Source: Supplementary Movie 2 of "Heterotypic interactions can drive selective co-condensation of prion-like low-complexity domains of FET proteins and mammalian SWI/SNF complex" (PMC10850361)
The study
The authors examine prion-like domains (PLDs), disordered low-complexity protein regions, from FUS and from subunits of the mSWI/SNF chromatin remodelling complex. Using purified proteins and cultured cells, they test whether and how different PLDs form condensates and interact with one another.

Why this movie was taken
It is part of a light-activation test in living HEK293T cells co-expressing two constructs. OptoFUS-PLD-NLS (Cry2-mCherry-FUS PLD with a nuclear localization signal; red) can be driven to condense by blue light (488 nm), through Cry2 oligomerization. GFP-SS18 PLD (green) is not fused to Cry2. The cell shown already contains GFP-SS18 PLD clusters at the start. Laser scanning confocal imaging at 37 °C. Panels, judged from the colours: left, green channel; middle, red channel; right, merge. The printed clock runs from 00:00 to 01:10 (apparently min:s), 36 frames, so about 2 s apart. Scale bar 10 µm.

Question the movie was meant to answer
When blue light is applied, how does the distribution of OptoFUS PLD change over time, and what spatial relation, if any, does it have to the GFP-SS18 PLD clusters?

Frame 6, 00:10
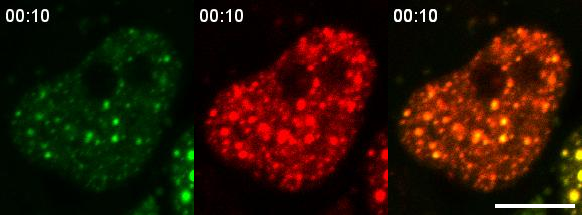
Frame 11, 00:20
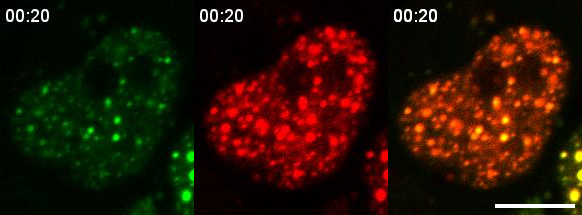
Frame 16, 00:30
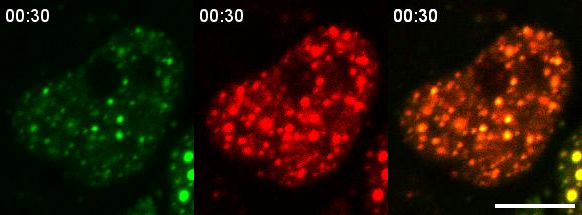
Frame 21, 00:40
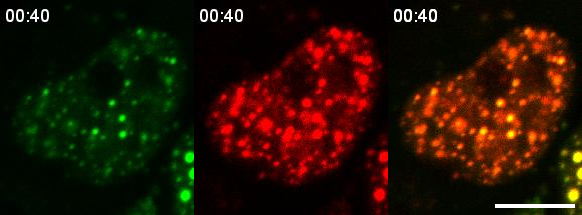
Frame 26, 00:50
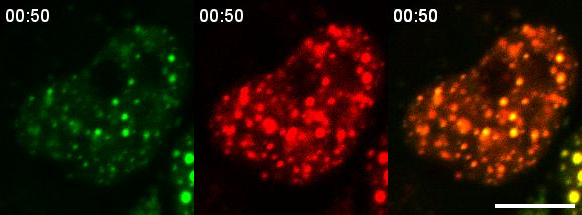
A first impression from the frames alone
SS18-rich and FUS-rich bodies sit side by side for tens of seconds without evening out. Seen: a GFP-SS18 PLD-rich body stays against a GFP-poor OptoFUS lobe through to 01:10, and an adjacent pair behaves likewise. Inference: the two PLDs attract enough to share condensates but may keep distinct phases, because each prefers its own kind, or because Cry2 crosslinking traps composition. The long persistence contrasts with the rapid initial redistribution of OptoFUS. Different depths within the optical section remain a serious alternative.

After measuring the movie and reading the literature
One old SS18 cluster beside a poorer neighbour
After blue light, one of twelve old SS18 clusters kept a neighbouring FUS droplet with clearly less SS18 for about a minute, but the contrast is exaggerated by a saturated red channel, the second example partly evened out, and contact or separate phases were not shown.

The count speaks against a general effect. Of 12 SS18 clusters that existed before light and could be followed in Movie 2, one kept a neighbour with at least 1.8-fold lower SS18:FUS ratio for most of frames 6-36. In Movie 3, 0 of 15 did. Tests of contact, OptoFUS exchange and recovery in the dark cannot be run on these files, so the first reader's mechanism (distinct phases or Cry2 trapping) is unsupported.

What is seen: in the nuclear centre a bright SS18 body sits 1.1-1.7 um from an OptoFUS lobe throughout. Its SS18 signal above nucleoplasm is 7.3 times the lobe's at first and 5.7 times at the end, so the difference lasts but shrinks. The lobe is not unusually SS18-poor: its ratio (0.19) is close to that of ordinary unclipped puncta (0.20-0.24). The red channel is saturated at the seed. At lower gain in Fig. 7e the seed is bright in FUS as well, and the lobe is faint in both colours. Unclipped edge pixels put the seed about twofold above the nuclear median, but a simulation shows that clipping and blur can shift this measure by about 1.5-fold upwards, or downwards. A real excess is likely; its size is uncertain.

The second example, the elongated flank body, appears as one rod only from frame 14-15. Its SS18 contrast falls from above 5 to 1.3-2.9, with fluctuations that may be depth. It partly evens out, contrary to the title of the finding.

Across the nucleus the two proteins rise together (r=0.80-0.87), and close neighbours are no more different than random pairs. Five of 12 seeds stay above 1.4 times the median ratio in Movie 2, but only 1 of 15 in Movie 3. Ratio rank is partly kept in Movies 2 and 3 and not significantly in Movie 1.

The simplest account is history: some old seeds stay richer in SS18, new droplets start with little, and separate bodies lie close in a crowded nucleus. This is inference. Published FRAP shows SS18 half-recovering in about 10 s, which counts against very slow exchange of SS18 and leaves room for arrest of OptoFUS, untested. Immiscibility is unlikely, since the purified domains form uniform droplets.

The source paper reports seeding and miscibility, not this pair. The nearest paper opened, PMC10667521, already shows lasting composition set by order of addition and arrest. What remains new is one ambiguous pair in one nucleus.

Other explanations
1. Display clipping alone. FOR: red saturated at the bodies; Fig. 7e shows the lobe faint; clipping raises the flank ratio in simulation up to about 1.5x. AGAINST: A and B reach 2.1-2.5x the median and exceed most other clipped bodies. About 15% as the whole explanation.
2. Different depths. FOR: single section, rod fluctuates. Explains apparent contact, and is compatible with the leading explanation; not testable here.
3. Cry2 crosslinking or arrest trapping composition in touching bodies. FOR: slow fall of contrast in A. AGAINST: rod loses contrast; 1 of 12 seeds only; no OptoFUS mobility data. About 7%.
4. True immiscible PLD phases. FOR: the one persistent pair. AGAINST: amplitude correlation; close neighbours no more different than random pairs (equal at frame 36, 0.37 v 0.37); rod partly evens out; uniform purified SS18-FUS droplets (Fig. 6c). About 3%.

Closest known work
PMC10667521 (Lin et al. 2023, passages opened), nearest: Whi3 condensates keep distinct RNA content when an RNA is added late, because RNA is arrested while shared protein exchanges. Same: order of assembly sets lasting composition. Differs: protein-RNA, arrest and colocalisation measured. Left as new here: at most one unequal pair of two PLDs in one nucleus, without contact or arrest shown.
PMC10850361 (source, passages opened): same movie, reports seeding and mixing, not unequal neighbours.
PMC10491635 (passages opened): simulations give internally demixed condensates when homotypic exceed heterotypic interactions.
PMC9931050 (abstract only): designed two-component multiphase condensates. PMC8613291 (abstract only): chromatin slows nucleolar coalescence in simulation.

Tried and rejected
Misregistration: rejected. Clipped two-Gaussian fits: poor (red RMS 18-28, widths at bounds), not used. A free-side fit crashed. Local segregation across the nucleus: not found, neighbours 0.19-0.37 v all pairs 0.28-0.37 in |log ratio|. Near-pair test in Movie 3: 0-3 pairs, not usable. Clipping simulation: shows my flank measure can be biased either way. Seed count: went against generality, 1 of 12 and 0 of 15. Two green tracks may be lost when they dim, and two frame-1 seeds ended on one point and were merged.

